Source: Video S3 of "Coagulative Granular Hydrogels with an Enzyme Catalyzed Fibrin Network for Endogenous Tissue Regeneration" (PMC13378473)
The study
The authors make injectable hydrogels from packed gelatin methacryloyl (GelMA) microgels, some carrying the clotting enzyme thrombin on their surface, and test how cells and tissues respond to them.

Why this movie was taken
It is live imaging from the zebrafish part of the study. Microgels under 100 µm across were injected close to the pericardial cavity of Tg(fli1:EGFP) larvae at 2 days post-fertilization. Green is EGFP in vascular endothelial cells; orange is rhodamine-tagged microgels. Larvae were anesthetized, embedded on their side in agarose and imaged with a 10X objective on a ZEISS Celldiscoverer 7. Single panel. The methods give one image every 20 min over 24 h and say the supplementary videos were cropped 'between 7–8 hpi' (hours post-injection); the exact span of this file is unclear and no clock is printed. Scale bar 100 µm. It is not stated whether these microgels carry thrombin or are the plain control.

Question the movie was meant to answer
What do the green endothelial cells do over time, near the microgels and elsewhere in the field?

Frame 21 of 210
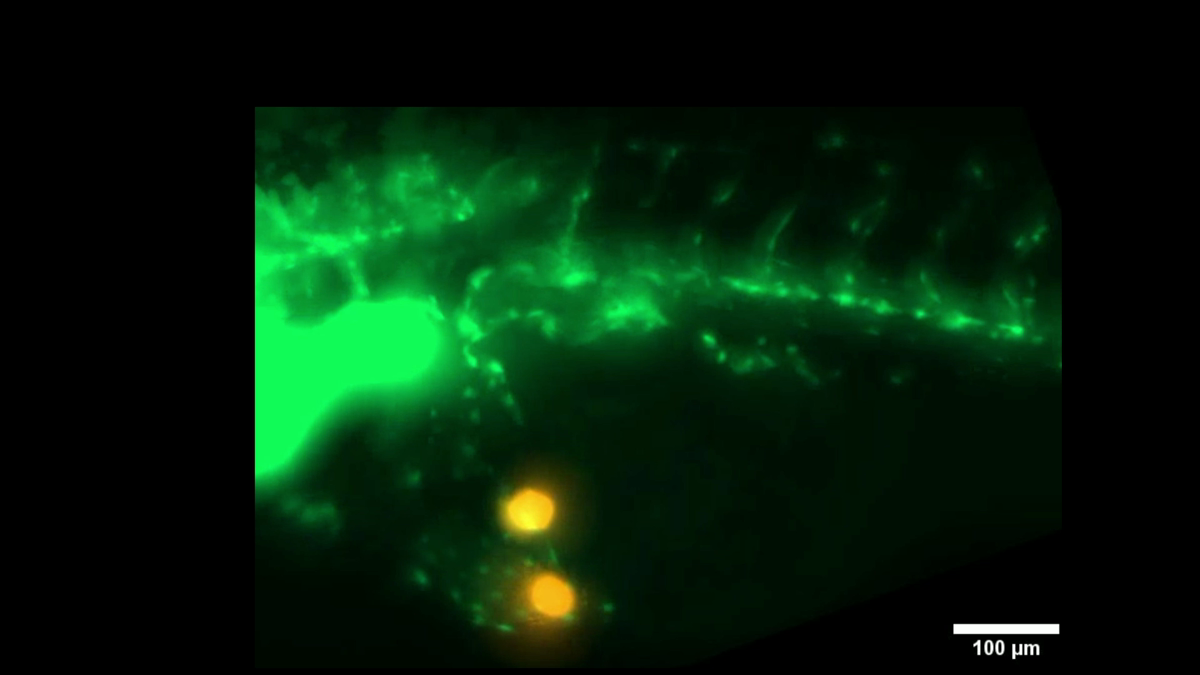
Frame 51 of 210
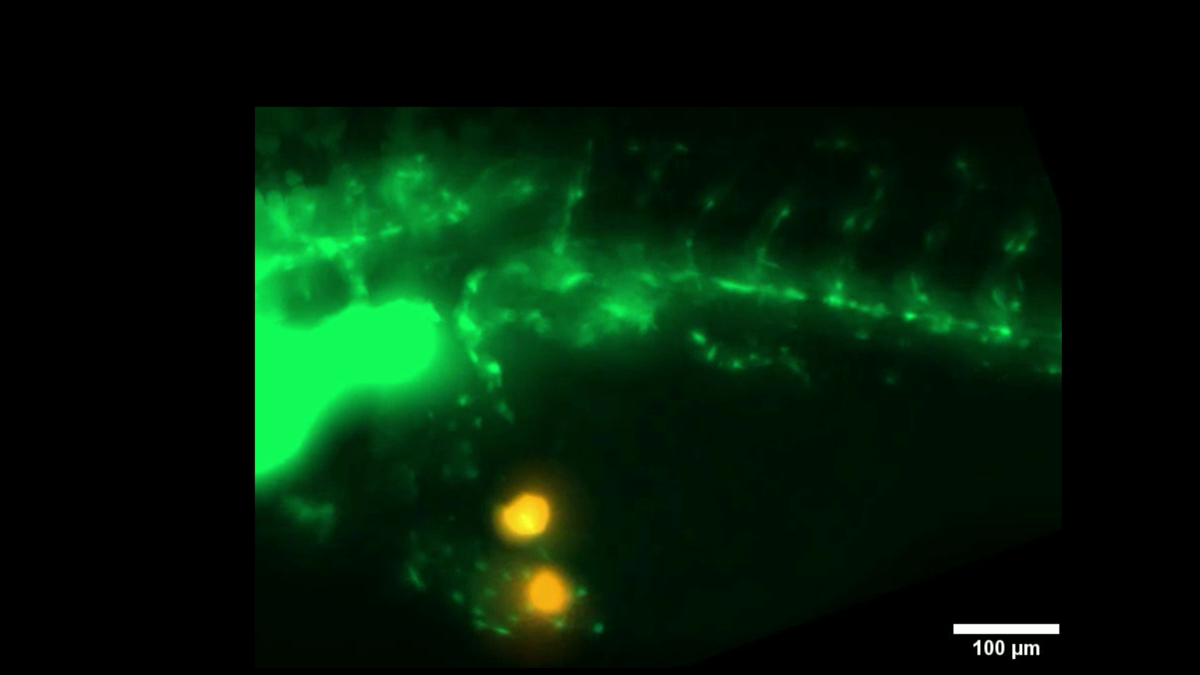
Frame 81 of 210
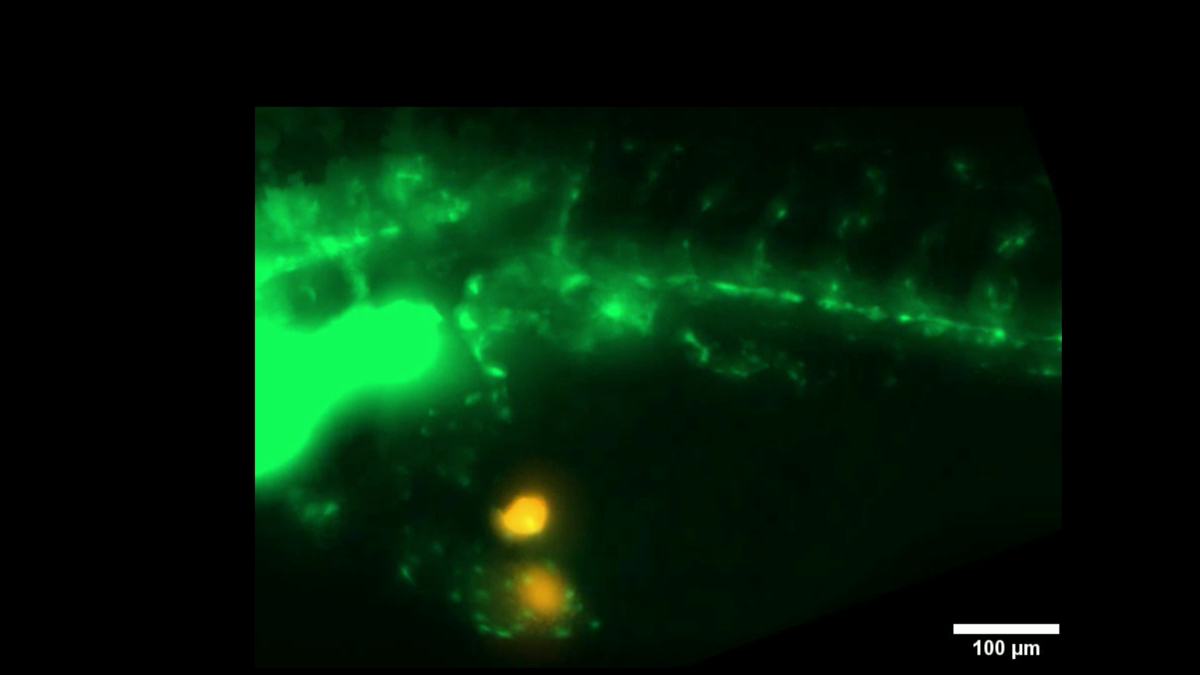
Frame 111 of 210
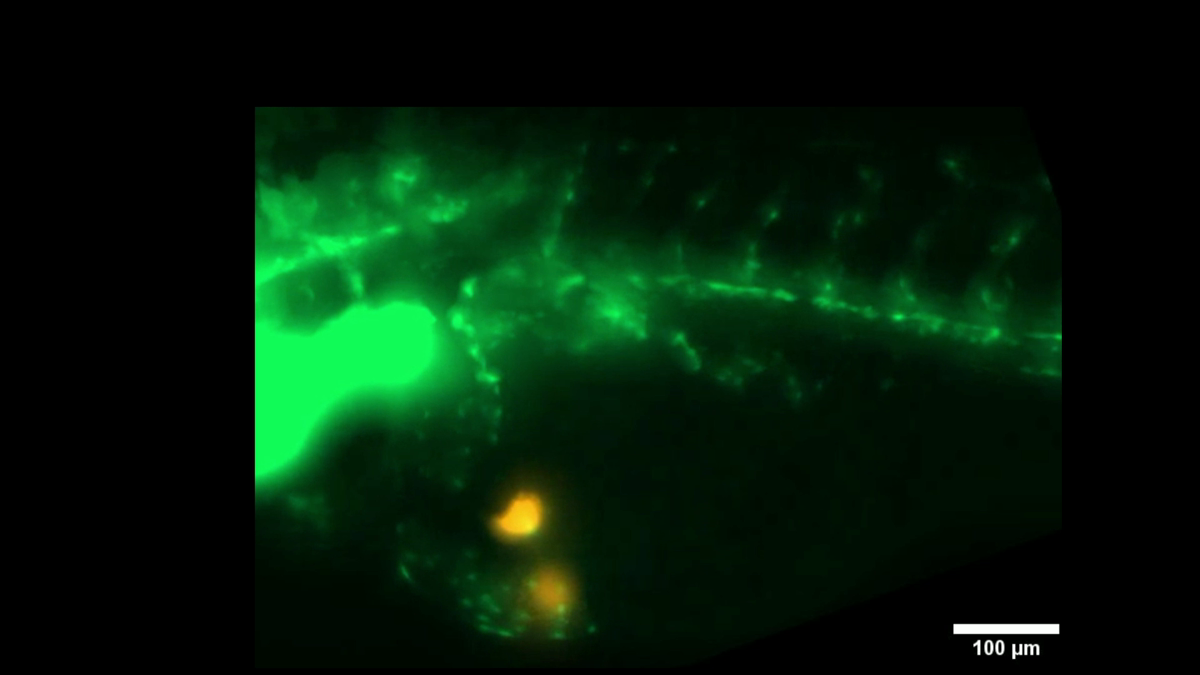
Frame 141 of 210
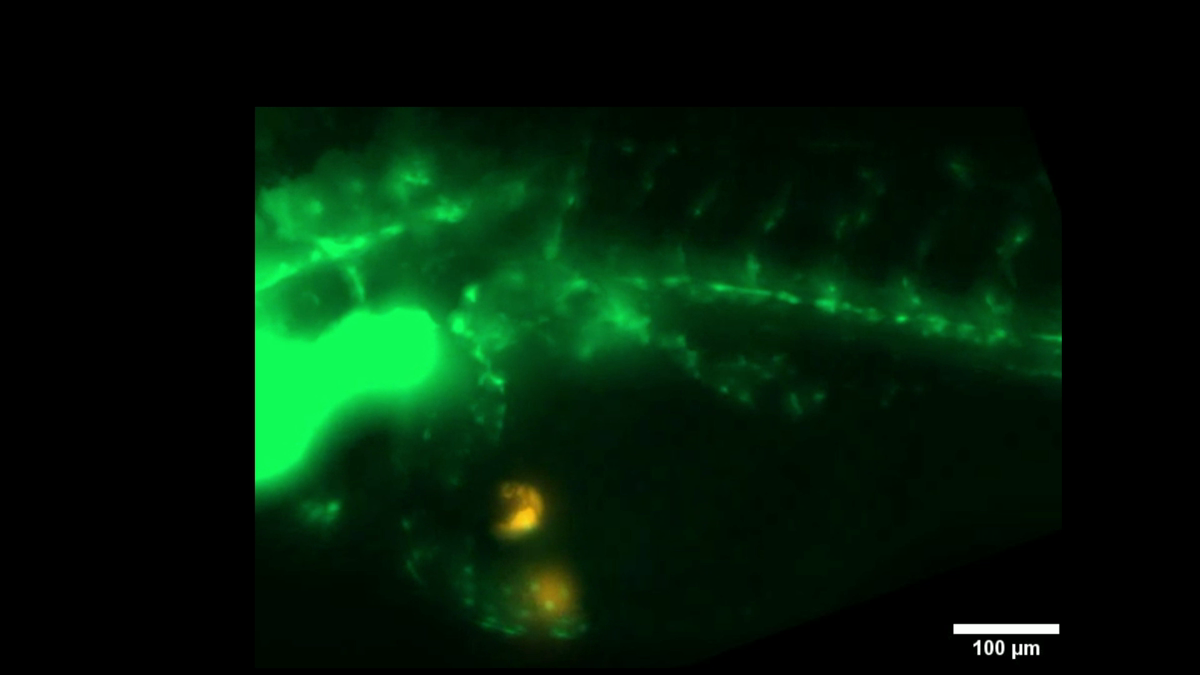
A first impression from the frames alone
The upper microgel is lost from one side, and the defect widens from a persistent notch. Seen: the notch forms on the head-side upper edge by about frames 35-51, deepens to frame 111, then opens across that half while a bright crescent remains opposite. A small dark nick may already mark that edge in frame 1. Uniform hydrolysis or bleaching should dim the whole bead, whereas a one-sided front suggests a local agent or a weak spot. Inference: protease release or uptake by an unlabelled leukocyte at that face, or crack growth from an injection defect. No fli1-positive cell is clearly seen in the notch. Rotation of a non-spherical gel is still possible.

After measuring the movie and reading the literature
Gel bead in living fish disappears from one side
A fluorescent gelatin bead placed in a zebrafish larva is worn away from its head-facing upper side, and dye-bright granules appear in the emptied space; cells eating the gel could explain this, but no such cells were labelled and crumbling is not excluded.

What eats the bead is not shown: no leukocyte marker, inhibitor, bead-only control or 3D volume is available. What is shown is that the bead goes from one side, in 2 of 2 beads that can be judged, one in each of two larvae.

The file holds about 21 real time points, each repeated about ten times, roughly 7 h if the stated 20 min interval applies. The upper bead, about 50 um across, is already weak on its head/dorsal rim at frame 5. The defect deepens slowly to frame 55, faster from 65, and opens across that half between frames 115 and 125, while the opposite side stays bright. Bead area falls from 2442 to 884 px and summed red by 59%, with the peak still near saturation. Bleaching would not carve a one-sided bay. Artificial blur enlarges the bead and conserves its light, the reverse of what happens. Rotation cannot remove light, and the missing direction is constant to frame 125, although a turn of about 20 degrees follows.

In the other zebrafish movie a larger bead keeps its rim on that side to about frame 105, then recedes there from about 38 to 26 px by frame 185 while the tail side stays at 37-39. So a defect present from injection is not needed in every case. The shared direction also fits exposure to pericardial fluid or the beating heart.

The first reader did not report that, from frame 125, the emptied half of the upper bead holds small orange granules. Red there rises from 22 to 60 between frames 105 and 155 while the tail-side control falls from 41 to 27, and the granules have about the bead's colour ratio, so they carry rhodamine. This fits gel taken up by unlabelled phagocytes. Against it, the two granules that can be followed turn slowly with the bead and do not crawl like free cells, and no granules are clear in the second movie. Gel crumbs from a weak spot remain a serious rival, so I put cell uptake at about even odds. The lower bead fades but also blurs, and decides nothing.

The paper uses these videos only for vessel growth and, in the passages read, does not mention bead loss in fish. Figure 7 shows irregular or speckled beads later on without comment; degradation is reported in mice at three weeks. Live macrophage attack on implants in zebrafish is known, as is enzymatic loss of gelatin spheres. What is left is the fast one-sided time course in larvae: a new case of a known kind. A macrophage reporter, macrophage depletion, and beads kept in medium alone would settle it.

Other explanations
(1) Crumbling or dissolution from a pre-existing weak spot, enzyme-assisted, without a cell at the face; granules are gel crumbs or remnants (about 30%). For: notch sector dim at frame 5, granules move in step with the crescent. Against: the S2 bead has no deficit in that sector until about frame 115.
(2) Fluid exposure or rubbing from the pericardial cavity and heart on the head-facing side (about 13%). For: 2 of 2 beads lose the head/dorsal face. Against: does not predict granules. Not testable here.
(3) Rotation or tilt of a non-spherical bead as the main cause (about 5%). Against: summed red falls 59% and the missing direction is fixed for frames 5-125. For: a turn of about 20 degrees after frame 125 is supported by the crescent and the granules.
(4) Bleaching, defocus or display scaling (about 2% for the upper bead). Against: peak unchanged, edge sharp, blur control fails. Saturation could hide some bleaching of the core. Defocus is open for the lower bead.

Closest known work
Nearest, opened: PMC6899018. Live imaging of the foreign body response to sutures in adult zebrafish, macrophages gathering and fusing at the implant; cites frustrated phagocytosis and enzyme release that degrade implants. Same: live view of host response to an implant in zebrafish. Differs: adults, sutures, labelled macrophages; passages read show no gel bead receding from one face.
PMC9011108 (opened): gelatin microspheres degrade in collagenase in about 10 min, and in diabetic wounds become porous with neutrophils and macrophages present. Same: enzymatic and inflammatory loss of gelatin beads. Differs: histology over days.
PMC5898261 (opened): alginate:collagen microspheres and fli1a:EGFP zebrafish angiogenesis tests; no macrophage or neutrophil infiltration in mice at 5 days, which is mild evidence against routine phagocyte attack on such beads.
PMC3638012 (opened): not relevant.
PMC5512621 (search abstract only): review of macrophages and giant cells at implants.
Left as new: the time course and one-sided geometry in larvae, on 2 beads.

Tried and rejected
Laplacian-of-Gaussian granule count: capped blob sizes on the bead body, not used. Difference-of-Gaussian peaks over the whole disc: fired on the bead rim in early frames, not used. Strict peaks with tail control: head peaks at 5 of the last 9 time points, and one early false peak. Relaxed peaks: 7 of 9, one tail peak. All miss some granules seen by eye, so no granule number is claimed. My earlier claim that granules move independently was withdrawn after a check. The lower bead was rejected because its edge blurs. Ten searches found no time-lapse of a gelatin microgel eroding in a zebrafish larva, limited to open titles and abstracts.

